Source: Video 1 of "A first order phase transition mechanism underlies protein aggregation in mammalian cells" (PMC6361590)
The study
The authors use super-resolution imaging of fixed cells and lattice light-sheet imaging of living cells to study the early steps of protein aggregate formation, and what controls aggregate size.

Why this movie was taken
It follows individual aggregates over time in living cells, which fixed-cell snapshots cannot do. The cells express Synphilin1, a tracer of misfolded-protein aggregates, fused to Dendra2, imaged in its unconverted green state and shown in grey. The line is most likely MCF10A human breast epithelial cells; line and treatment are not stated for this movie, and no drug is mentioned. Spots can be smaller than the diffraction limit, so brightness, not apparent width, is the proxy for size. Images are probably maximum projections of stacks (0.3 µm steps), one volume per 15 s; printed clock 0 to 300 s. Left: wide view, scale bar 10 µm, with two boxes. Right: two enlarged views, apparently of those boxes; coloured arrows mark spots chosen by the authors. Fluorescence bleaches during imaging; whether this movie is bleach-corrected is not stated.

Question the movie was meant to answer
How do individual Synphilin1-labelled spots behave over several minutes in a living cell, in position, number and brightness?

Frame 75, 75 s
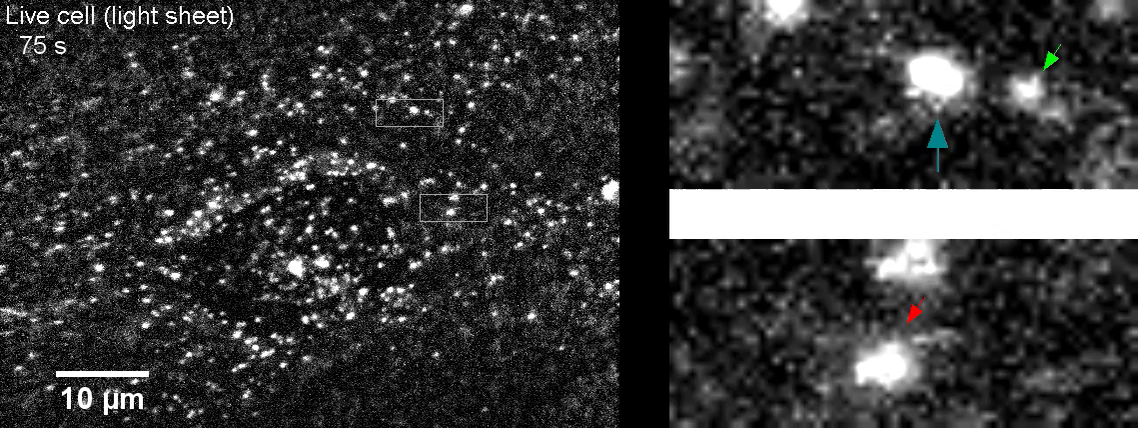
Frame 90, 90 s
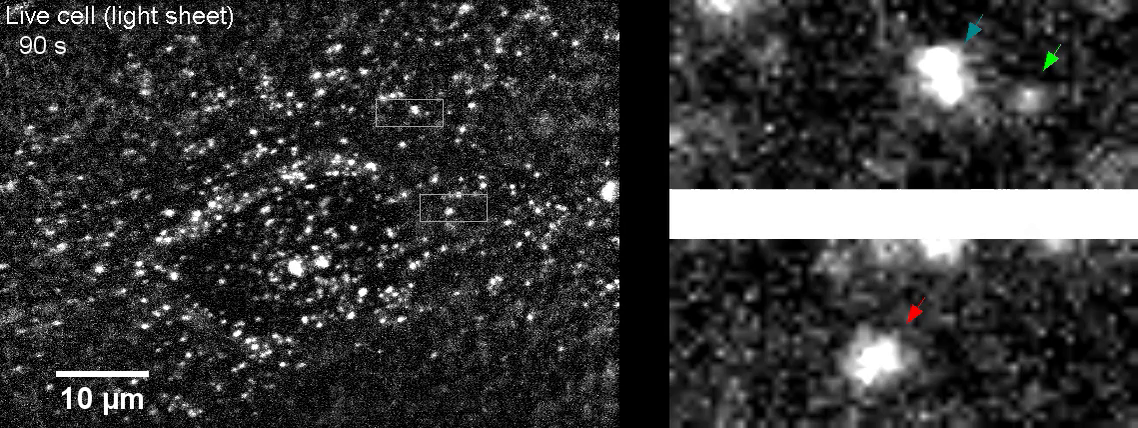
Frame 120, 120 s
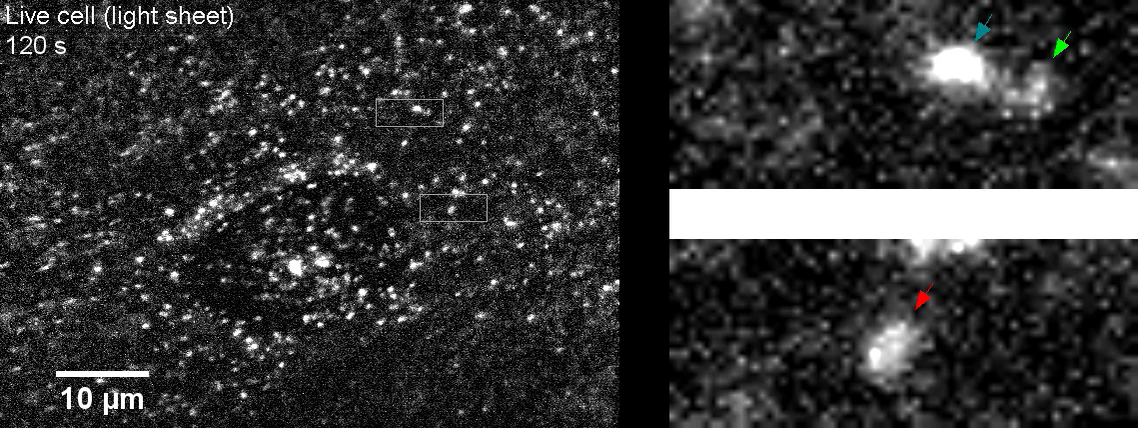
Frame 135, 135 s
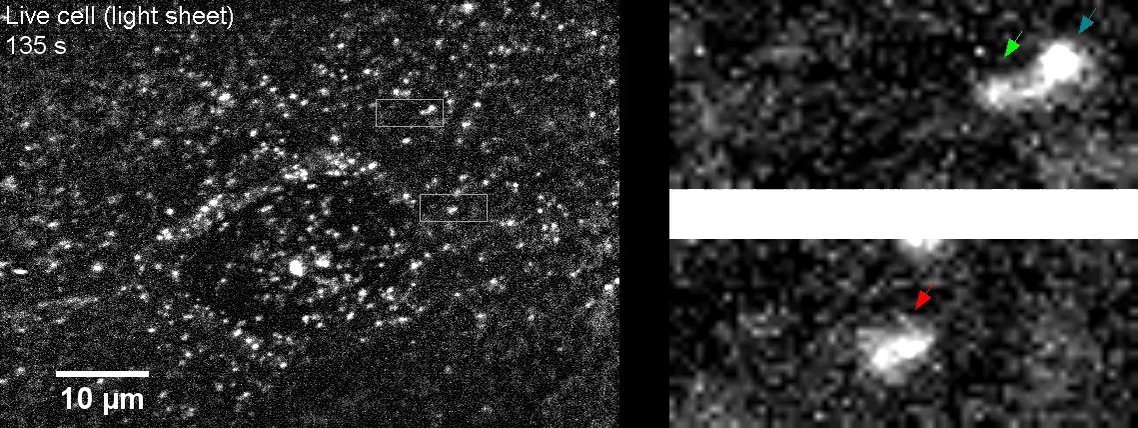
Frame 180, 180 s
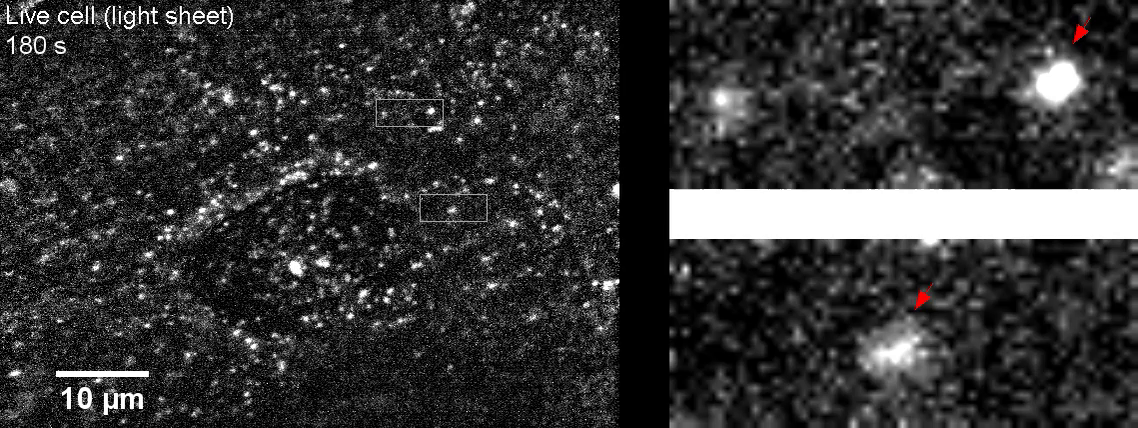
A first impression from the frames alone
A curved strand links two aggregates as they change sides, then disappears as one body forms. The frames show the faint neighbour as a stretched spot at 105 s and a patchy cloud reaching toward the joined aggregate at 120 s. At 135 s a continuous curved bridge about 1 µm long links the two, now on exchanged sides. At 150 s there is one lobed body with a faint tail along the line of the former bridge. Inference: the small partner may have been physically tethered and reeled in, either as a deformable strand of aggregate material or along a shared membrane tubule or filament. Simple collision of compact particles does not require a strand before merger. Motion during the stack is the main alternative, but the weak reach at 120 s and the tail at 150 s make three successive time points in agreement.

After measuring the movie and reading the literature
A brief band links two joining protein clumps
In one volume a real band of light joins two protein clumps shortly before they overlap, but one extra small clump explains it as well as a strand, and similar bands elsewhere did not measurably predict joining, so being reeled in is untested.

Small Synphilin1 aggregates wander through living cells and sometimes join. In one such event the first reader saw a curved strand and suggested that one partner was tethered and reeled in. The tests that would decide this, raw planes, faster volumes and organelle labels, cannot be run here, so mechanism is untested.

What is seen: one band, in one clear volume of 21. At 135 s the light between the partners stays above about 165 of 255, against a background near 36. It is in both views of the movie and in Figure 5D. Two blurred spots do not account for it, but one extra spot does; nothing longer is needed. At 120 s the reach is weaker, and the tail at 150 s is marginal.

The ending is less tidy than described. The body is lobed at 150 s, two peaks stand 1.3 um apart at 165 s, the second on the opposite side, and a compact spot appears at 180 s.

How unusual is the band? My first count, one pair in ten, was wrong: it included the scale bar. With graphics masked it is 26 of 1036 bright pairs here and 48 of 1605 in Video 2. Such bands are uncommon, but arise once or twice per volume. Among isolated pairs, bridged ones became a single peak in the next volume in 9 of 24 cases against 49 of 205 unbridged here, and 4 of 22 against 57 of 220 in Video 2; neither difference is significant, and the numbers are small. This neither supports nor excludes assisted joining.

Direction gives mixed evidence. In Video 1 spots are stretched along one axis and bridges favour it (9 of 26 against 99 of 694); in Video 2 they do not (6 of 48 against 184 of 1034). The band lies about 0.4 um off the bright body's straight path, against a trail from that body, although it overlies much of the faint body's path (inference). Both marked pairs in Video 2 also look linked before joining, by eye, which keeps a neck or shared track possible.

I favour, at about 60%, an extra small particle or movement of the faint body during the stack, projected into an apparent strand. The authors print the event as coalescence without comment on the link. The nearest paper opened shows polyglutamine aggregates fusing, elongating and fragmenting. What remains new is one suggestive link, not a demonstrated reeling-in.

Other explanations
1. Deformable neck of aggregate material (about 20%). For: light between the bodies at 120 and 135 s, gap ratio 0.41 to 0.68; Figure 5D; links by eye in both Video 2 pairs. Against: one clear volume, an extra spot fits equally, two peaks again at 165 s on the other side.
2. Both bodies on one tubule or filament (about 15%). For: 1.5 um step, common axis in Video 1. Against: no label; axis also present in the nuclear region (weaker evidence, since the projection includes cytoplasm above and below); no orientation excess for bridges in Video 2.
3. Display artefact or two-spot blur (about 5%). Against: two renderings, Figure 5D and the two- vs three-source fit.
A third particle and the faint body's motion are not separable here.

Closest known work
Nearest: PMC6322900 (opened, passages), live structured illumination of polyQ aggregates up to 22 Hz; frequent fusion and fragmentation, branched or elongated clusters, 1% beyond 1.5 um. Same: small mobile aggregates that join, elongate and break. Differs: polyQ in HEK cells. Left as new: only a one-volume link in a Synphilin1 pair, with no established mechanism.
PMC4894968 (opened, passages): small mobile AgDD aggregates coalesce; no strand found.
PMC10088059 (opened, passages): ER tubules contact P-bodies and mark the neck at fission; precedent for rival 2, but fission and other granules.
PMC3527391 (opened, passages): microtubule-dependent synphilin-1 aggresomes; no pairwise strand found.
PMC6361590 (source, opened): the same event shown as coalescence.

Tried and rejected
CORRECTION: my earlier base rate (155/1579 and 224/2080, about 10%, with very small orientation p values) is withdrawn. Picture check of the matches showed that the scale bar and its label had been counted in Video 1; the box outlines were also unmasked in both movies. After restricting the region and masking graphics the rate is 2.5-3%, the orientation excess weakens in Video 1 and vanishes in Video 2, and the 7% vs 15% next-volume contrast no longer stands. The mask also removed a few immobile bright bodies. A check used a low threshold and its output was cut. The first wide-view crop missed the box, corrected in a check.
Rejected: two-spot blur; compression artefact; bright body's straight trail, disfavoured. Untestable: flux conservation (clipping); optical smear versus motion along the cell axis. Searches for tethers found no match, which is not proof of absence.

